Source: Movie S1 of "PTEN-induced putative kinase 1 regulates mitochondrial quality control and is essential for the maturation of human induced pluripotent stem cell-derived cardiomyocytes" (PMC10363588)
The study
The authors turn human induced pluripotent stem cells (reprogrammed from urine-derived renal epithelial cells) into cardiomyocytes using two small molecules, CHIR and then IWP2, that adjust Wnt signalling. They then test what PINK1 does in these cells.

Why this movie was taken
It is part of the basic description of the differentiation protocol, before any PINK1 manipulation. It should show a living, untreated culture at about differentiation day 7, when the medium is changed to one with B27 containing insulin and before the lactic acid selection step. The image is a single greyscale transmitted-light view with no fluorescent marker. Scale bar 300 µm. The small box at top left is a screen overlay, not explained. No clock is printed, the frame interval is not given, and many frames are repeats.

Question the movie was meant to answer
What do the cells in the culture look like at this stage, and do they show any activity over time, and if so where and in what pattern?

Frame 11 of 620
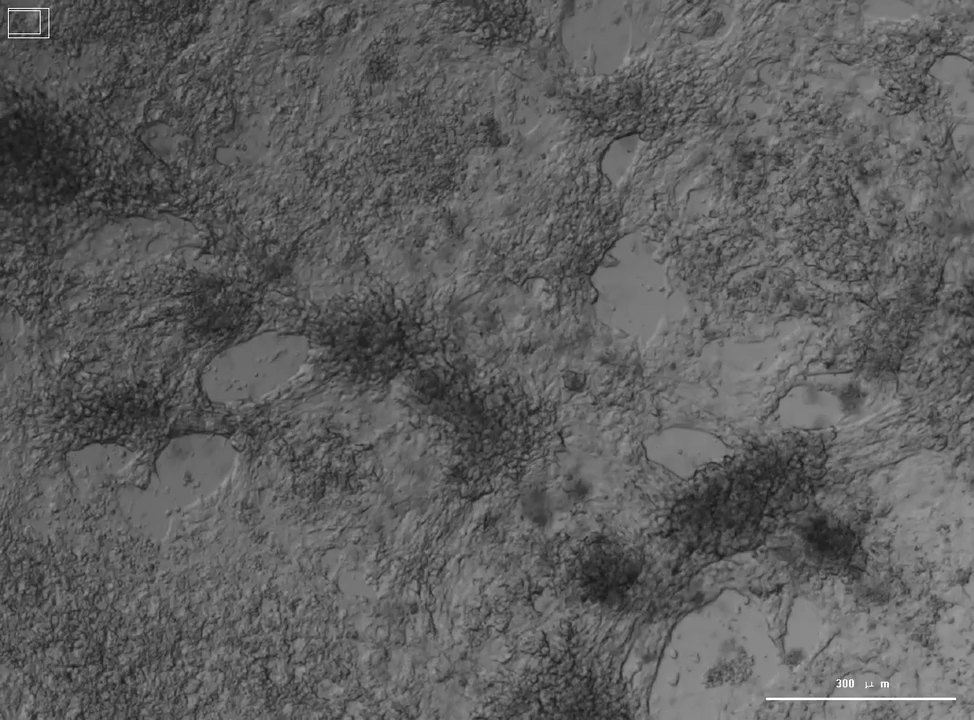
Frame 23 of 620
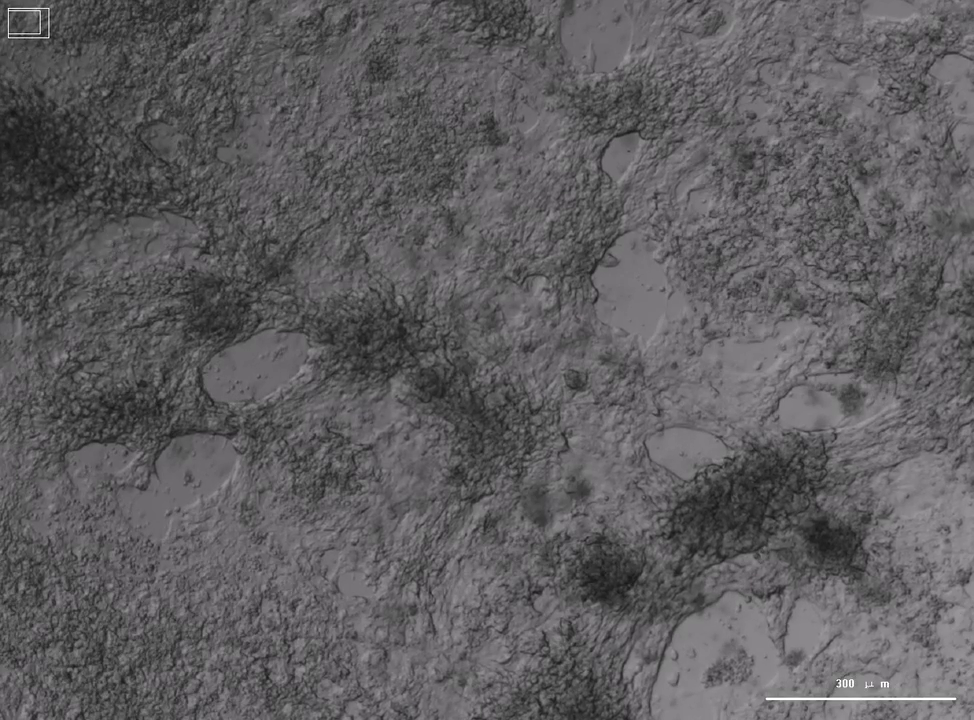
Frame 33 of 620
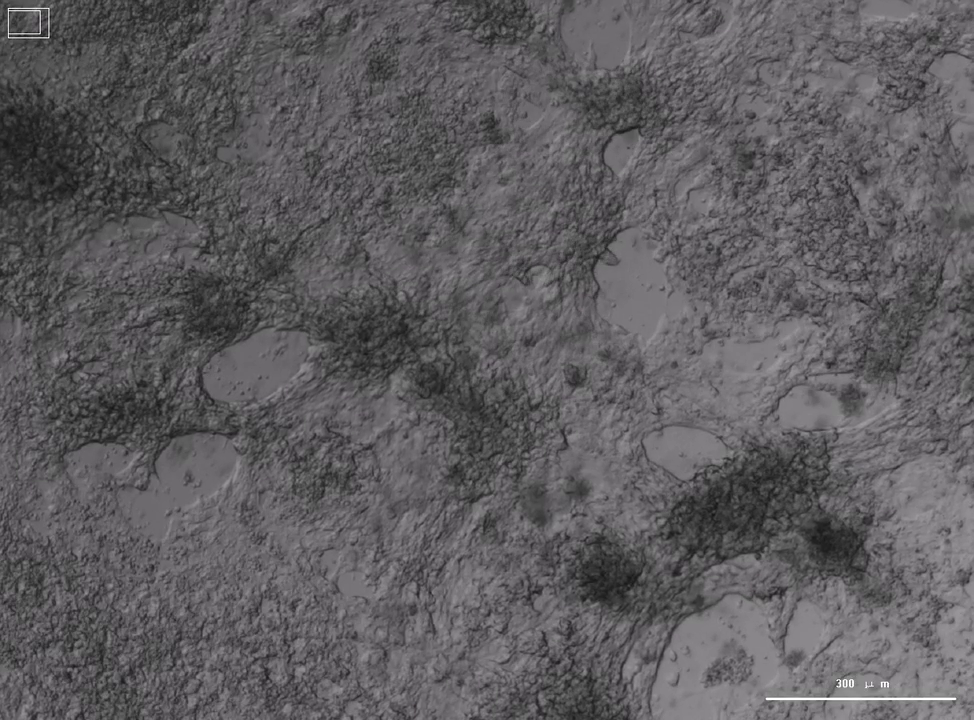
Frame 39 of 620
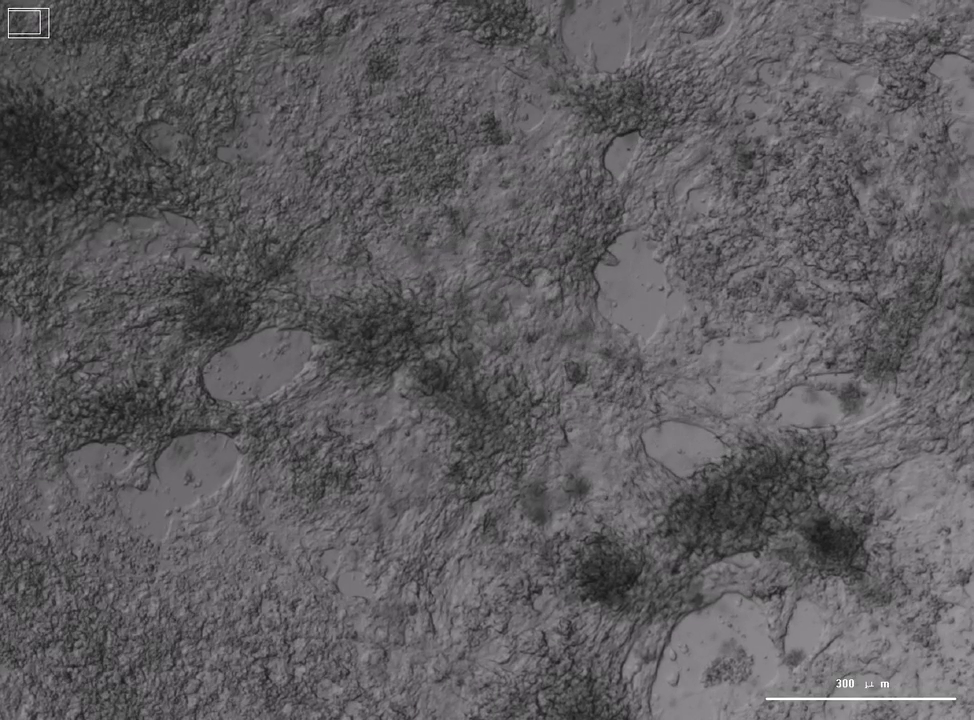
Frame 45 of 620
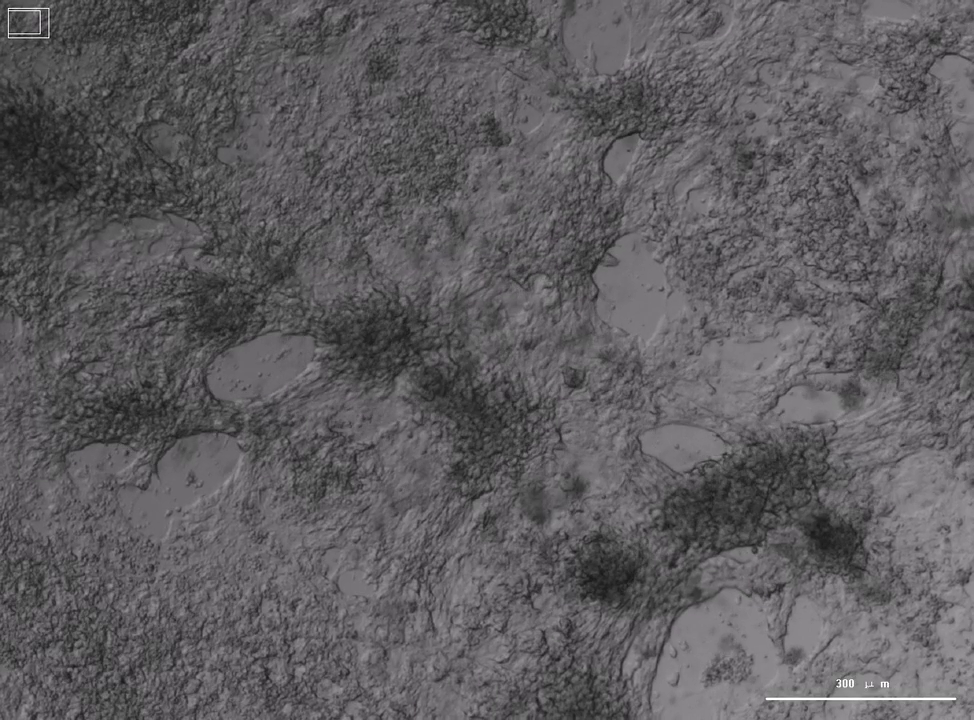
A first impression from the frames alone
The contraction takes about a third of the beat cycle to cross roughly 1.2 mm of tissue. Seen: the patch shortens at frame 33, the band at 39, the arm at 45 and the outlying mounds at about 49–55. The same order returns in every beat examined, with beats about 45 frames apart. The lag is a fraction of the cycle, so the unknown frame interval does not remove it. Known: well-coupled cardiomyocyte sheets conduct within a small part of a cycle. Inference: conduction is very slow or pauses at a few places, such as thin bridges, non-cardiac cells or poorly coupled young cells. The tissue would then work as weakly joined islands rather than one syncytium. Repeated frames give only about nine distinct images per beat, so single-step delays are coarse.

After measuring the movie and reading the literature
Early heart-cell beat crosses culture slowly and unevenly
In one week-old dish of stem-cell-derived heart cells, all 13 measured beats started in the same patch, took about a third of the beat cycle to spread roughly 1.25 mm, and were held up at the same place on the way.

Two tests that would settle the cause, electrical mapping and a recording with a clock, cannot be run here. What follows concerns one field of one culture and 13 complete beats.

The movie shows unselected human stem-cell-derived heart cells at about day 7, when beating first appears. The first reader saw contraction move from an upper patch, along a band, to outlying mounds, taking about a third of the beat. The pixels agree. I measured local shortening, not just movement, because a contracting patch drags its neighbours. Each beat lasts 44.7 file frames. Half-shortening comes at 5.6 frames in the top patch, 9.8 in the band, 14.5 in the centre and about 21 in the outlying mounds. Top patch to far left, about 1.25 mm, takes 31–37.5% of the cycle in 13 of 13 beats. A second tracker agreed within about half a frame at the sites along this path, and quiet regions gave nothing.

The front passes both sides of a quiet patch and meets below it, so no circulating wave is seen in the field. Late sites are usually stretched first, then shorten below rest, so they contract themselves; the lower-right mound is least certain.

The spread is uneven. The step from band to centre ran at 41 µm per frame, slower than the 80 average in 13 of 13 beats; the next step was slower in none. A model of a uniform wave in elastic tissue showed that timing is unreliable in some weakly shortening pixels, including points close to this border. I therefore used only pixels that passed that test; the contrast shrank but remained. One hold-up is supported; several pauses are not.

The best explanation is slow propagation through immature, unevenly coupled muscle. Speed is about 3.6 mm times beat frequency, or 2–7 mm/s at an assumed 30–120 beats per minute. The nearest known work gives 35 mm/s at day 18 and 120 mm/s at day 28 in human stem-cell monolayers (PMC5339708); this movie fits an earlier point on that trend. Contraction order can differ from electrical order in older sheets (PMC7511828), so the hold-up may be partly mechanical. 'Weakly joined islands' goes too far: the regions sampled followed one to one in every beat.

The source paper says only that pulsating clumps were seen on day 7; Figs 1, S1 and 4 and the supplement do not time the beat. Slow conduction in young cells, and delay at bridges or among mixed cells (PMC6610482), are known. This is a clean, unreported example of expected behaviour, of modest interest.

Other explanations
1. Mechanical delay only, with near-simultaneous excitation. For: in older hiPSC-CM sheets contraction order need not match electrical order (PMC7511828). Against: onset is ordered and continuous over 1.25 mm and a third of a cycle of delay would be needed. About 12% for the whole lag; higher, about 30%, for the local hold-up.
2. Passive pulling mistaken for late contraction. For: most downstream sites are stretched 1–5% first; part of the lower-right mound's fall is recoil; the null model misplaces timing in low-strain pixels. Against: late sites go 4–10% below rest, little pre-stretch at top right (0.3%) and oval edge (0.7%), and the lag and hold-up survive in pixels that pass the null. About 3% for the lag, about 15% for the hold-up.
3. Separate pacemakers locked in phase. Against: same order in 13 of 13 beats, continuous contours. About 5%.
4. Re-entry around the quiet right-hand patch. Against: both sides activate from the top down and meet; more than half the cycle has no new onset. A loop outside the field is not excluded. Under 5%.
5. Coarse sampling or repeated frames. Against: simulation, split-half, interleaving. Rejected.
6. Stretch triggering the next site. For: pre-stretch at most sites. Against: sites with almost none fire in sequence. Not excluded, about 5%.

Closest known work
Nearest: PMC5339708 (opened): directed human stem-cell cardiomyocyte monolayers that start contracting around day 7; electrode arrays show stable fronts at about 35 mm/s on day 18, rising to 120 mm/s on day 28. Same: stable source, spreading front, slow when young. Left as new: mechanical timing at first beating (day 7) in a patchy unselected culture, with a fixed local hold-up.
PMC5059139 (opened): first beats in mouse embryo; calcium transients cross non-contractile regions; propagating calcium waves at day 7–8 of mouse ESC differentiation. Differs: mouse, calcium; no matching lag in passages read.
PMC6610482 (opened): narrow-to-wide bridges and mixed cells give conduction delay or block in hiPSC-CM, mostly at high pacing rates. Candidate cause; engineered and paced.
PMC7511828 (opened): contraction order may differ from electrical order in hiPSC-CM sheets; basis of rival 1.
PMC8370973 (opened): hiPSC-CM aggregates forming a connected beating network; no such delay in passages read.
PMC4710702 (opened): regional calcium synchrony in hiPSC-CM clusters; no such lag in passages read.

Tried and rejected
Rejected: repeated-frame artefact; optical-flow artefact (second tracker; a synthetic warp was recovered with |r| = 0.99, opposite in sign from the warp convention); drift or lighting (quiet areas 0.2% or less; mean brightness within 1%); re-entry in view; passive pulling as the main cause.
Measurements against my reading: the uniform-speed elastic null misplaced timing at close-in strip points and in part of the contracting area (5th–95th percentile errors -1.4 to 21 frames at the shorter coupling length, -0.6 to 12 at the longer), so the speed comparison was repeated in the 69% of contracting pixels that pass. There the band/centre contrast is smaller (41 µm/frame) than the close-in 27. The null uses measured strain as its input, so it is only a rough test. A sigmoid fit along the path runs slightly backwards just before the strip (10.1 to 9.0). Just above the strip one 121 µm step has a mean delay of -0.1 frame per beat although the map gives 1.0. Top to band was slower than average in only 5 of 13 beats.
First scale-bar reading (204 px) included stray pixels; corrected to 192. One failed script. No absolute speed is claimed.

